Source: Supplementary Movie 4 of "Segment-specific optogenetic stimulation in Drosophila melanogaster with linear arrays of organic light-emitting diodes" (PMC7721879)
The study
The authors build arrays of narrow OLED pixels (100 µm wide, 100 µm gaps) to light single abdominal segments of Drosophila larvae, activating or inhibiting sensory neurons locally, and record the movements.

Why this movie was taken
It is an example of local activation in a forward-crawling third-instar 5-40-GAL4 > CsChrimson larva, whose sensory neurons carry a light-gated activator. The larva is pinned dorsal side up in a water-filled PDMS channel on the OLED array and filmed in infrared light (greyscale, no fluorescent marker; recordings at 25 Hz). One pixel lights segment A5 for 3 s at 15 µW/mm2. After a text card, the top panel shows the larva (scale bar 500 µm); the bottom panel plots the manually tracked position of the muscle contraction wave (orange dots; anterior up, posterior down; bar 2 mm) against time in seconds. Blue marks OLED position and on-time; dashed lines mark 0 and 3 s. Which end of the larva in the image is the head is not stated.

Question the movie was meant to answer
How do body-wall contractions behave before, during and after light on one segment, and where along the body?

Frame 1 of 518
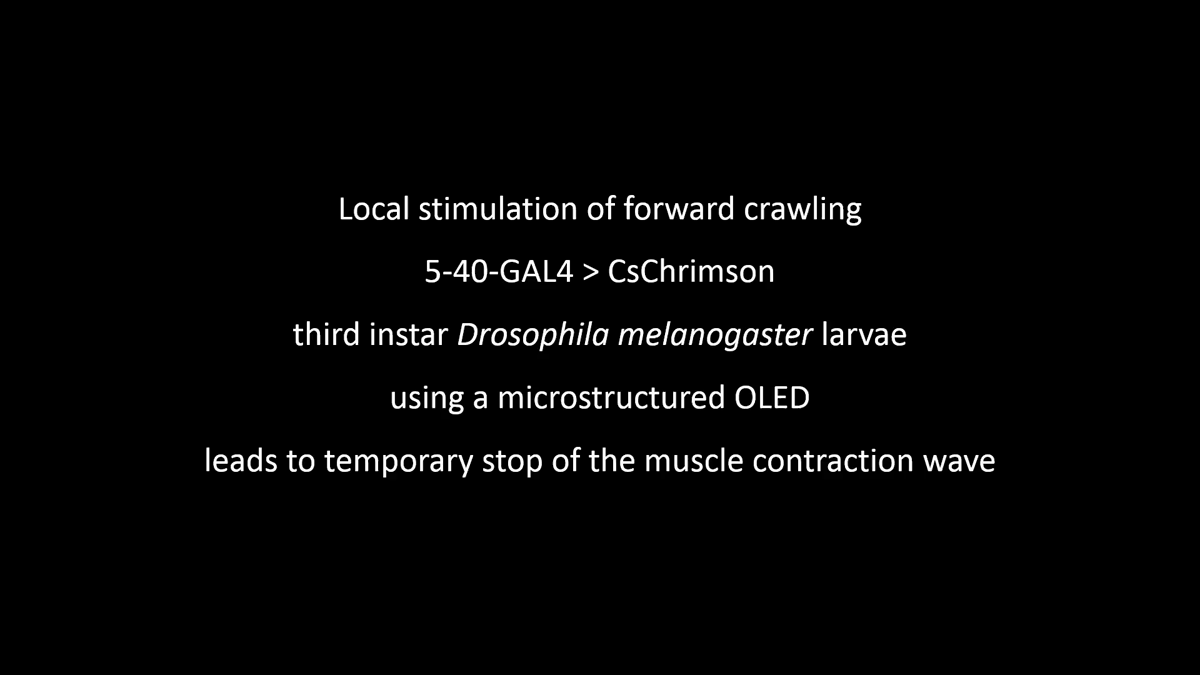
A forward-crawling larva moves itself with a wave of body-wall muscle contraction that starts in the tail segments and passes forward, one segment after another, to the head. Each segment has a repeated set of muscles, motor neurons in the ventral nerve cord that drive them, and sensory neurons in the body wall that report stretch, touch and noxious stimuli. Earlier work shows that central circuits can generate the wave without sensory input, but only slowly, so proprioceptive feedback about which segment has contracted normally helps pass the wave on promptly.

In this larva, 5-40-GAL4 drives CsChrimson in sensory neurons. Light opens this cation channel and depolarises the neurons, so lighting A5 for 3 s should send a false sensory message from about one segment while its neighbours report normally. The test is whether that local message alters a wave, and whether the wave is affected at A5 or elsewhere.

No animal is visible yet: the opening card only names the genotype and stage and states the authors' result, a temporary stop of the wave. The larva's state, its baseline rhythm and the place where any wave stops remain to be seen. The card alone cannot tell which sensory class or central pathway would cause the stop.

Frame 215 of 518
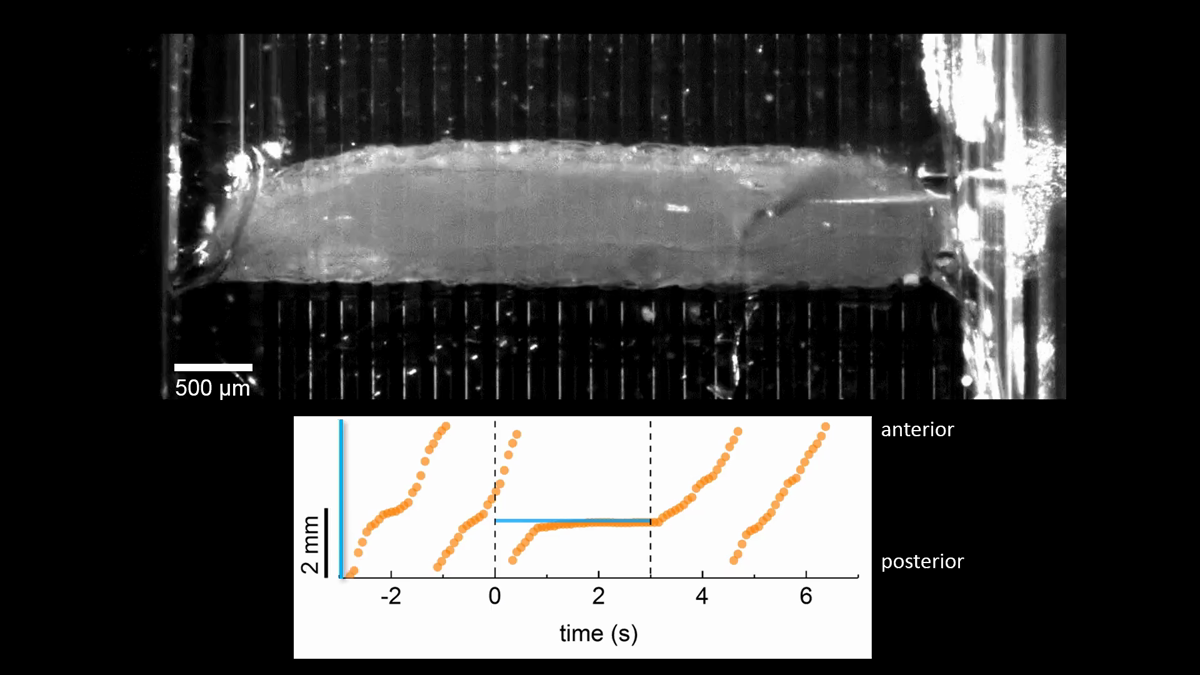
The larva is now in its channel, still before the light: the playback marker sits near −3 s, so the animal itself shows only its unstimulated state, an extended body with no clear wave. The tracked plot, however, already gives the whole experiment. Two waves start about 1.7 s apart, and both slow somewhat in mid-body, so some delay near A5 is normal here. The second has already passed A5 when the light comes on, and it runs on to the head.

A third wave starts at the tail about 0.3 s into the light, then slows just behind the lit segment and holds there until shortly after 3 s. It then resumes from that place, and the next wave crosses A5 without stopping. Light on A5 therefore spares wave initiation and contraction further forward, but blocks passage locally and reversibly. Probably the false sensory signal inhibits recruitment of the next segment, although the trace cannot identify the circuit.

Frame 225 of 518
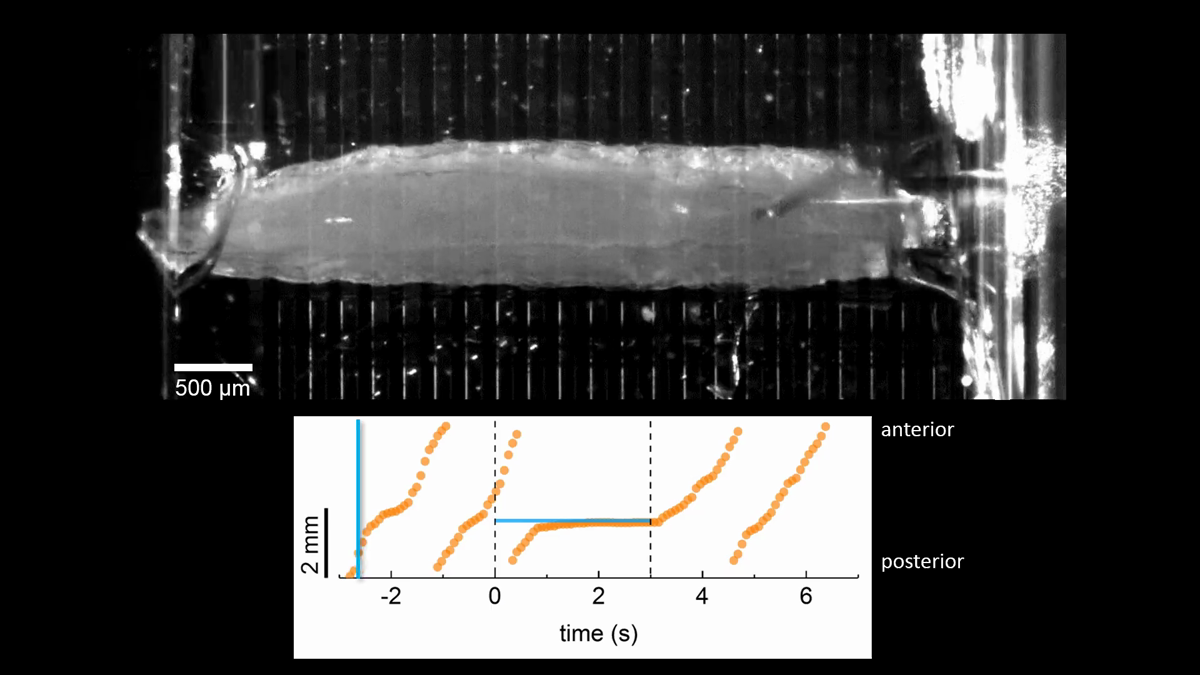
The tail segments are contracting, starting the first baseline wave about 2.6 s before any light reaches A5. One end of the body narrows and draws inward by roughly a quarter of a millimetre, while the opposite end pushes out past its earlier limit and the mid-body hardly shifts. The retracting end is therefore probably the tail and the protruding end the head, which matches the tracked wave having just left the posterior.

The two ends move almost together, long before the tracked contraction reaches the head, so head protrusion is not the wave arriving there. In freely crawling larvae, tail, gut and head advance together at the start of a stride, before segmental contraction travels through the body wall. Probably tail contraction pushes viscera and haemolymph forward within the closed body cavity, perhaps helped by active head extension. Wave initiation is thus intact in this restrained animal without stimulation.

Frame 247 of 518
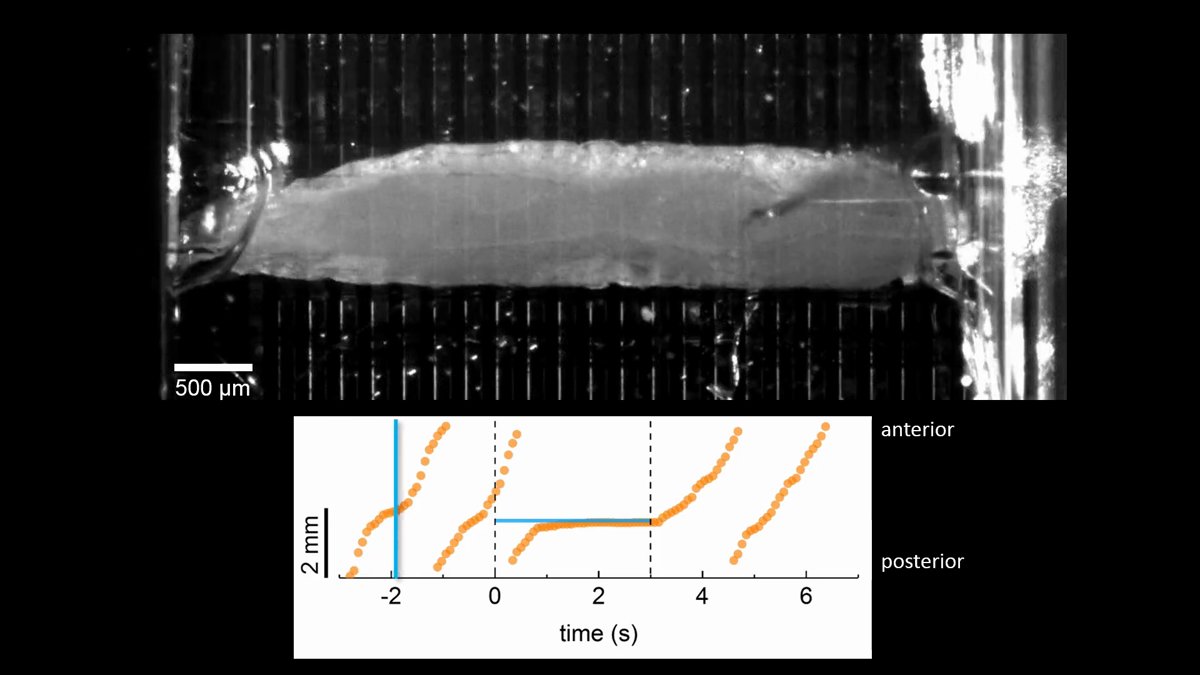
The first unstimulated contraction wave has left the tail and reached mid-body, with the segments behind it relaxing again. The tail end stays drawn in until about −2.3 s, then refills and lengthens, while folds gather in the body wall roughly 2 mm ahead of it. This matches the tracked position, just past the level of A5, and strengthens the assignment of tail and head.

The head holds its extension while the tail is contracted, then withdraws by roughly a quarter of a millimetre as the tail refills, although the wave is still far behind it. Relaxing tail segments probably let fluid and viscera shift back, with the pins preventing the tail from keeping its forward step; active head retraction could contribute.

The wave runs quickly through the posterior segments, then slows about threefold near A5 but keeps advancing. Without light, recruitment here is therefore delayed, not blocked, whether by handling, restraint or the segments' own properties.

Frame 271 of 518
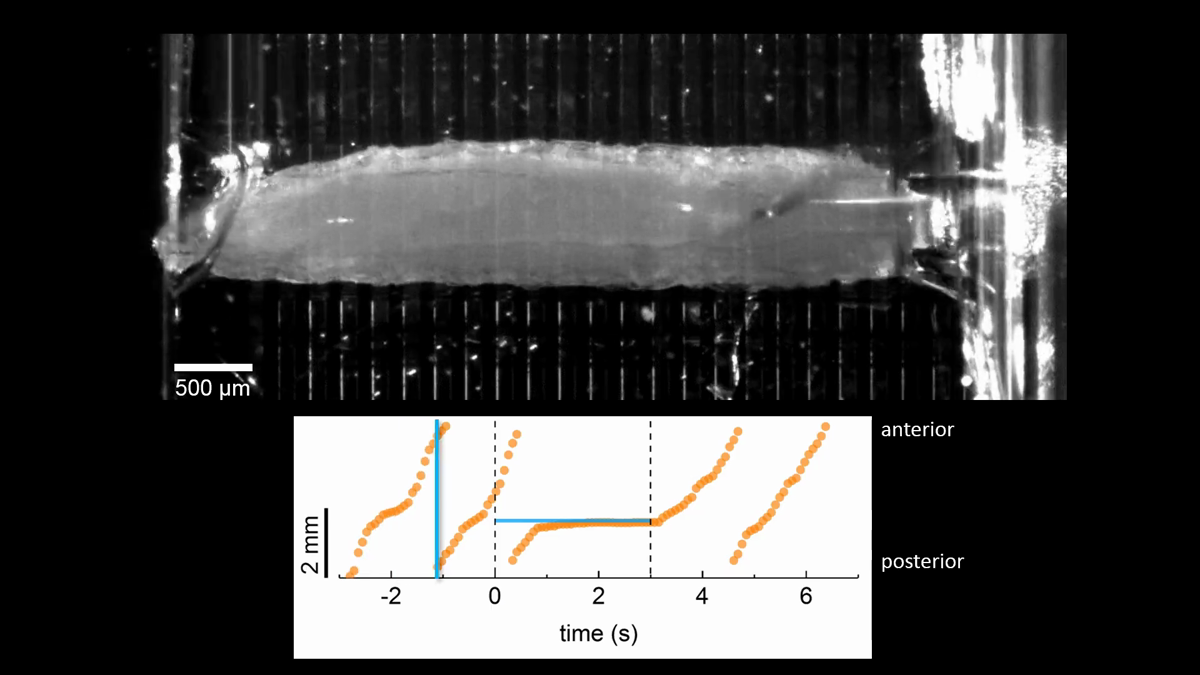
The first baseline wave sweeps through the anterior segments to near the head, and the tail launches the second just before it finishes. Once past mid-body the wave speeds up about fourfold, to roughly 4 mm/s. The body wall behind the head bunches into folds at about −1.5 s and then smooths as those segments relax. The delay around A5 was therefore local: the anterior segments are recruited promptly.

By −1.1 s the tail has drawn in again and the head has pushed forward past its pin, repeating the paired movement seen at the first wave's start. Here, though, the head end moves first: it turns forward at about −1.6 s and gains more than 0.1 mm before the tail clearly retracts from about −1.3 s. Fluid pushed from the tail therefore cannot start the head's advance. Anterior contraction or active extension probably starts it, and displaced contents may add to it later.

The overlap of the two waves is brief. In freely crawling larvae too, the next tail contraction tends to follow closely on the previous wave reaching the head, so the unstimulated cycle appears intact.

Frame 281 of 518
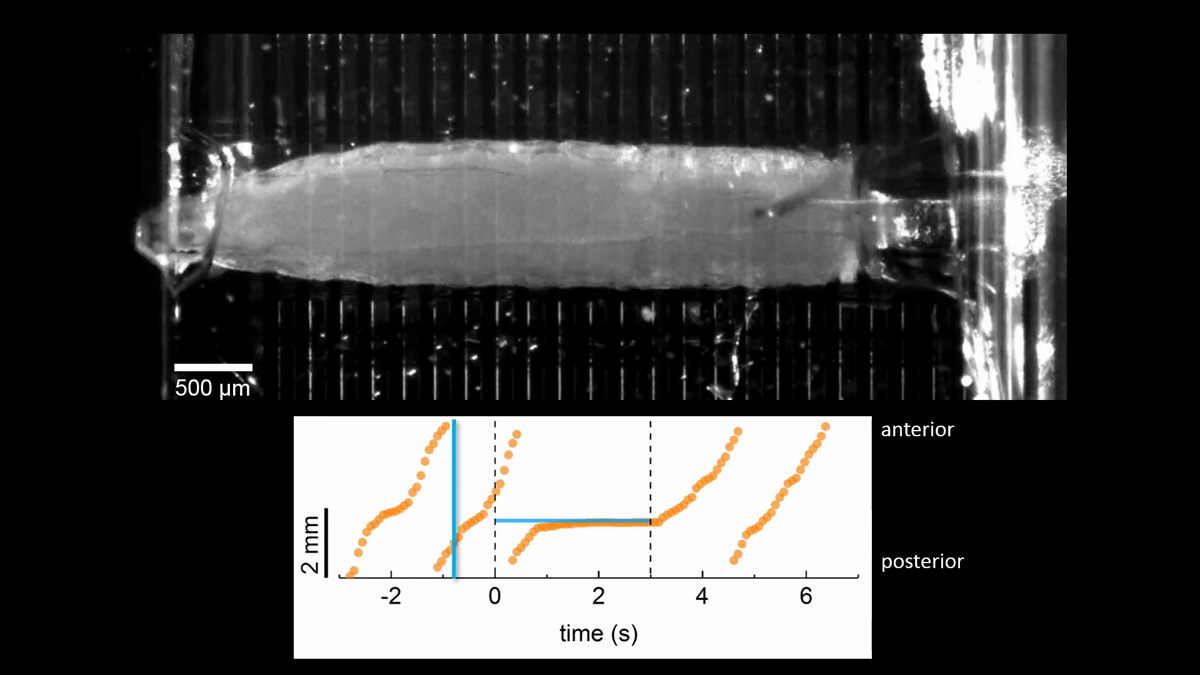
The tail contraction of the second baseline wave completes and passes into the next posterior segments, advancing about 0.7 mm on the tracked trace by −0.8 s. The posterior tissue draws forward by about 0.25 mm, mostly in the first 0.2 s, and the body wall just ahead of it becomes finely folded, as expected of shortening segments. The outermost tail structures stay at the pin and lengthen into a thin, clear stretch. The pin therefore probably anchors the terminal cuticle, while muscle shortening pulls soft tissue, and perhaps viscera, away from it.

The head advances only about 0.1 mm more, reaches its limit early and stays there, although the first wave finishes at about −0.95 s. Tail and head displacement are thus unequal: a fluid push may contribute, but compression along the body, head stiffness and active head muscles could also shape the movement. The posterior segments still recruit promptly without light.

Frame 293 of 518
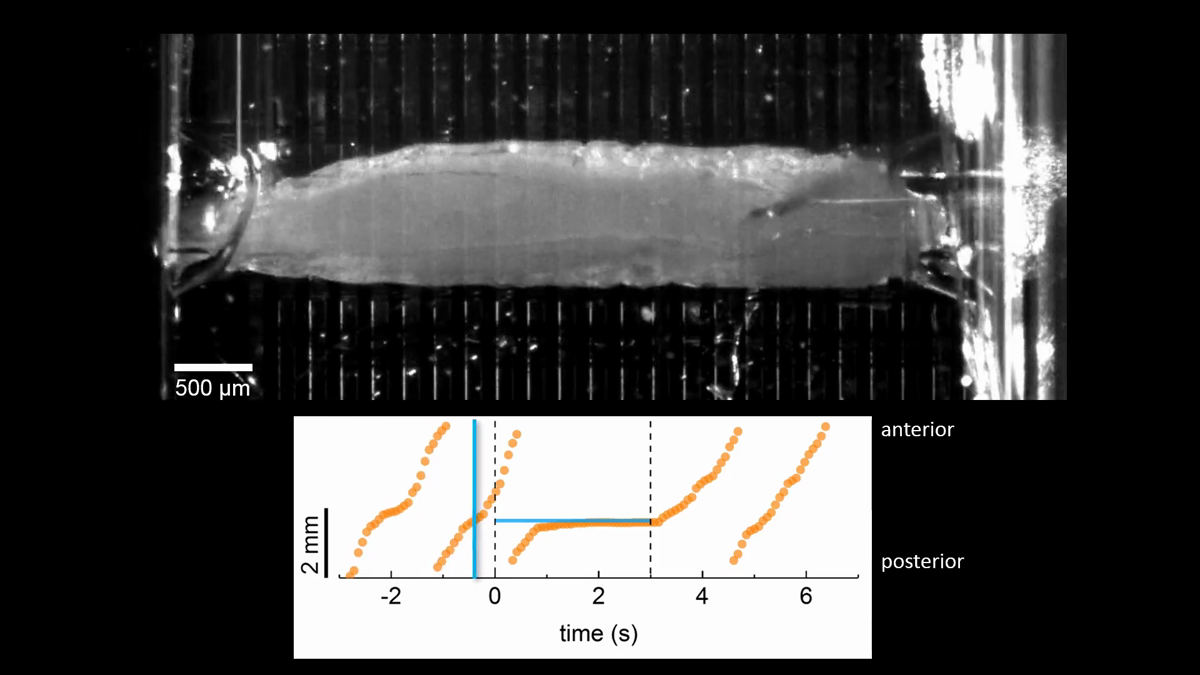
The second baseline wave has reached the level of A5 about 0.4 s before the light, and the tail segments behind it are relaxing. On the tracked trace the contraction covers roughly 0.6 mm in this interval and loses about half its speed in the second half, to around 1 mm/s. This repeats the mid-body delay of the first wave, so a slow but continuous passage past A5 is the animal's own baseline, against which a stop under light must be judged.

The tail tissue pulls back toward its pin by about 0.2 mm, undoing most of its latest forward draw. The tissue behind the head retreats by about 0.1 mm over nearly the same period, while the head tip holds until the last 0.1 s or so. Relaxing tail muscles probably let viscera and fluid move back, with cuticle recoil helping; the late tip withdrawal could be passive drag or active head retraction.

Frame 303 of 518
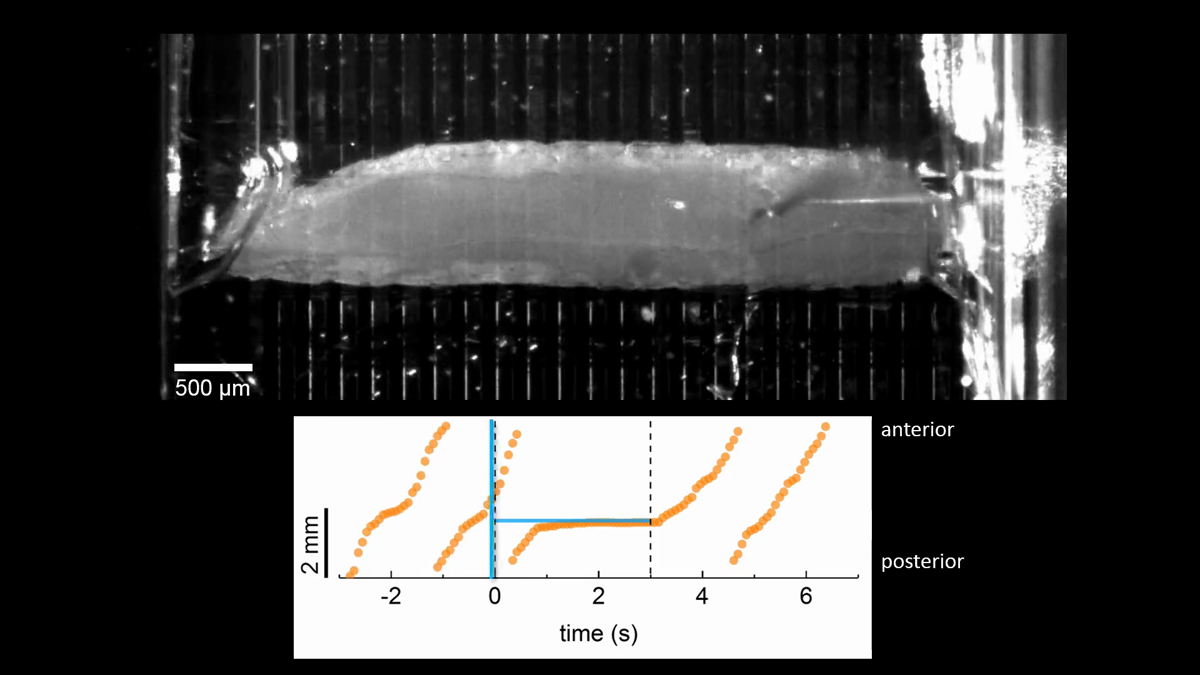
The second baseline wave clears A5 and speeds into the more anterior segments just before the light comes on, so A5's sensory neurons cannot be stimulated until this contraction has left them. The tracked contraction gains about 0.7 mm: it creeps forward until roughly −0.2 s, then runs at 2 to 3 mm/s. As in the first wave, recruitment is slow around A5 and quick ahead of it, so this delay clears without any change in illumination. This wave can show whether light on A5 disturbs a contraction already further forward, but not whether it blocks passage.

The relaxing tail extends another 0.2 mm toward its pin and the body wall there smooths. Over the same period, tissue at the head draws backward by a little over 0.1 mm, pulling its restraint with it, and by the end is more wrinkled. Backward flow of contents and tension along the body wall probably link the two ends, though head muscles could be retracting actively. The tracked wave has not reached the head.

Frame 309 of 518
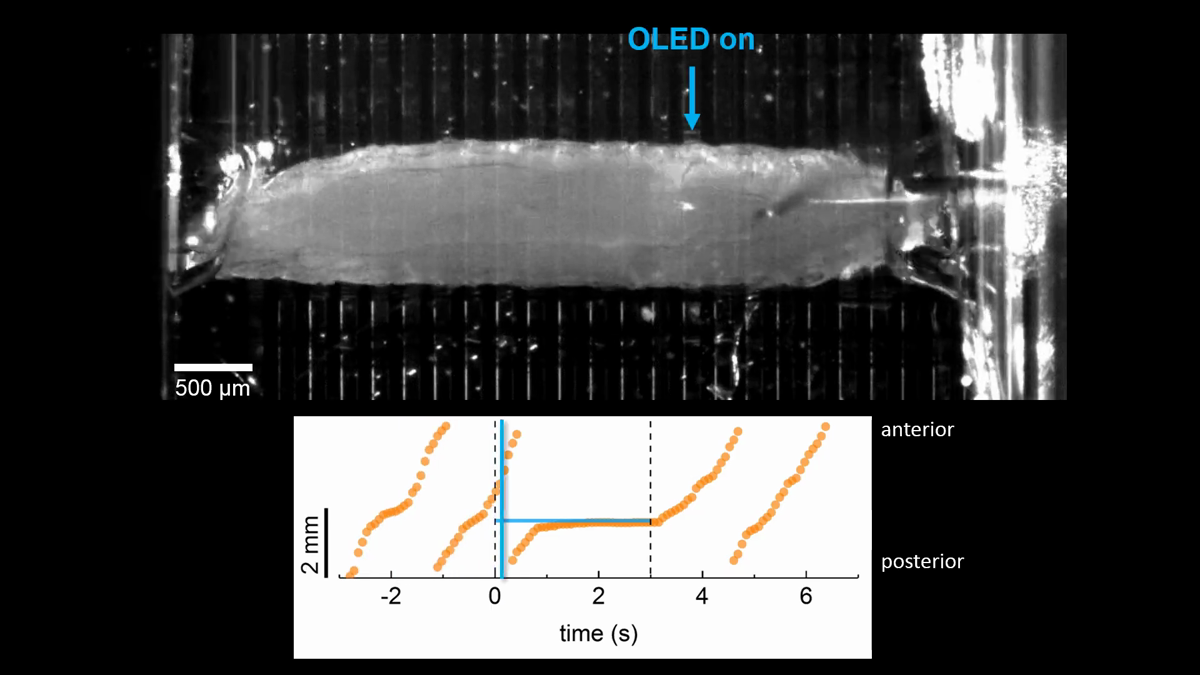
A new contraction cycle is already starting at the tail as light reaches A5, while the second wave keeps running forward ahead of the lit segment. Over the first 0.13 s of light this tracked wave moves on at 2 to 3 mm/s, so it is not stopped.

The tail tissue begins drawing away from its pin within about one frame of light onset and retreats by 0.2–0.3 mm. The head end turns forward at the same moment or slightly earlier, pushing its restraint about 0.1 mm by the end. As in the second cycle, the tail therefore does not lead the head, so fluid pushed from the tail cannot be what starts head extension; anterior contraction or active extension probably does.

The third cycle therefore begins mechanically earlier than the 0.3 s I gave from the trace. The previous wave is also further from the head than when the second cycle began. Light might have hastened the tail, but its movement begins so close to onset that an already committed contraction seems likelier. Stimulating A5's sensory neurons has not prevented initiation; the test of passage through A5 is still to come.

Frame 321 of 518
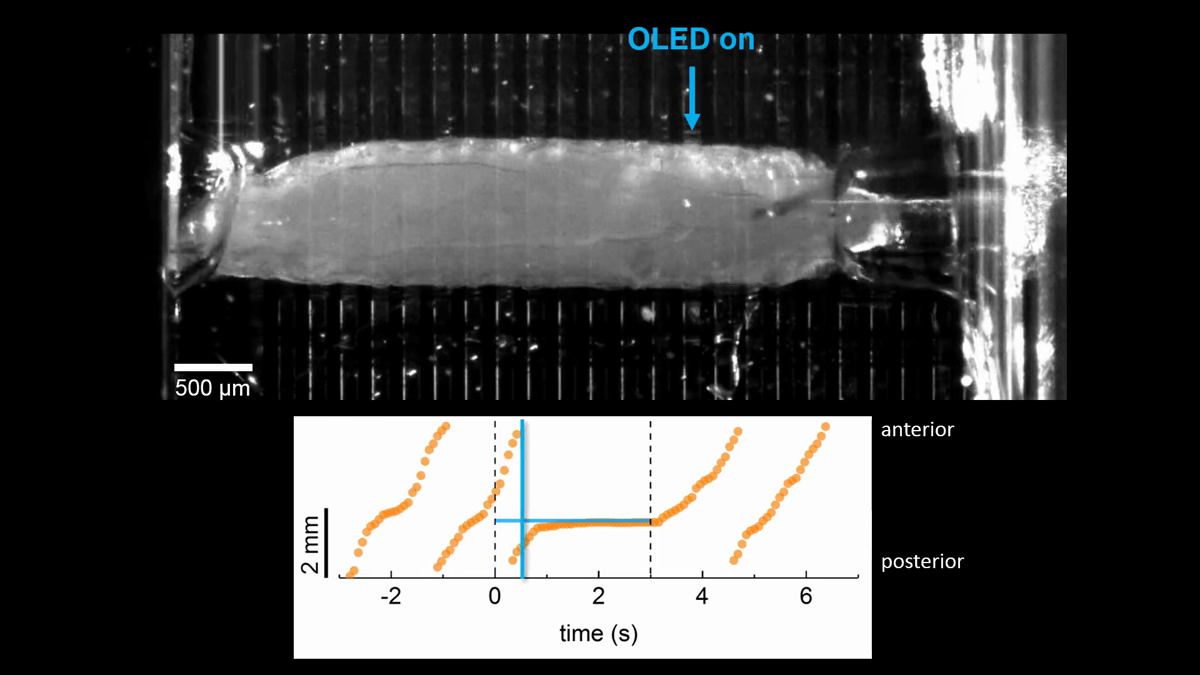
The second wave finishes at the head about 0.4 s into the light, while the third advances promptly through the posterior segments. A5's sensory neurons have been lit for half a second, yet recruitment behind them still looks normal: the tracked contraction covers about 0.4 mm in 0.2 s, similar to baseline, and remains roughly 0.7 mm behind the lit segment. Tail tissue draws another 0.35 mm forward from its pin, and the body wall ahead of it stays bunched as those segments shorten.

The head tip pushes out about 0.2 mm more, peaks at about 0.35 s, then withdraws almost fully while the tail is still shortening. Only the tip retracts: the tissue just behind the head keeps its forward position. In the baseline cycles the tip stayed out until the tail relaxed, so this is not contents flowing back from the tail, and muscles of the most anterior segments or head probably pull the tip in. The second wave's arrival there could do it, although the first wave's arrival did not; a sensory-evoked withdrawal from the A5 light is the other candidate. This single trial cannot separate them.

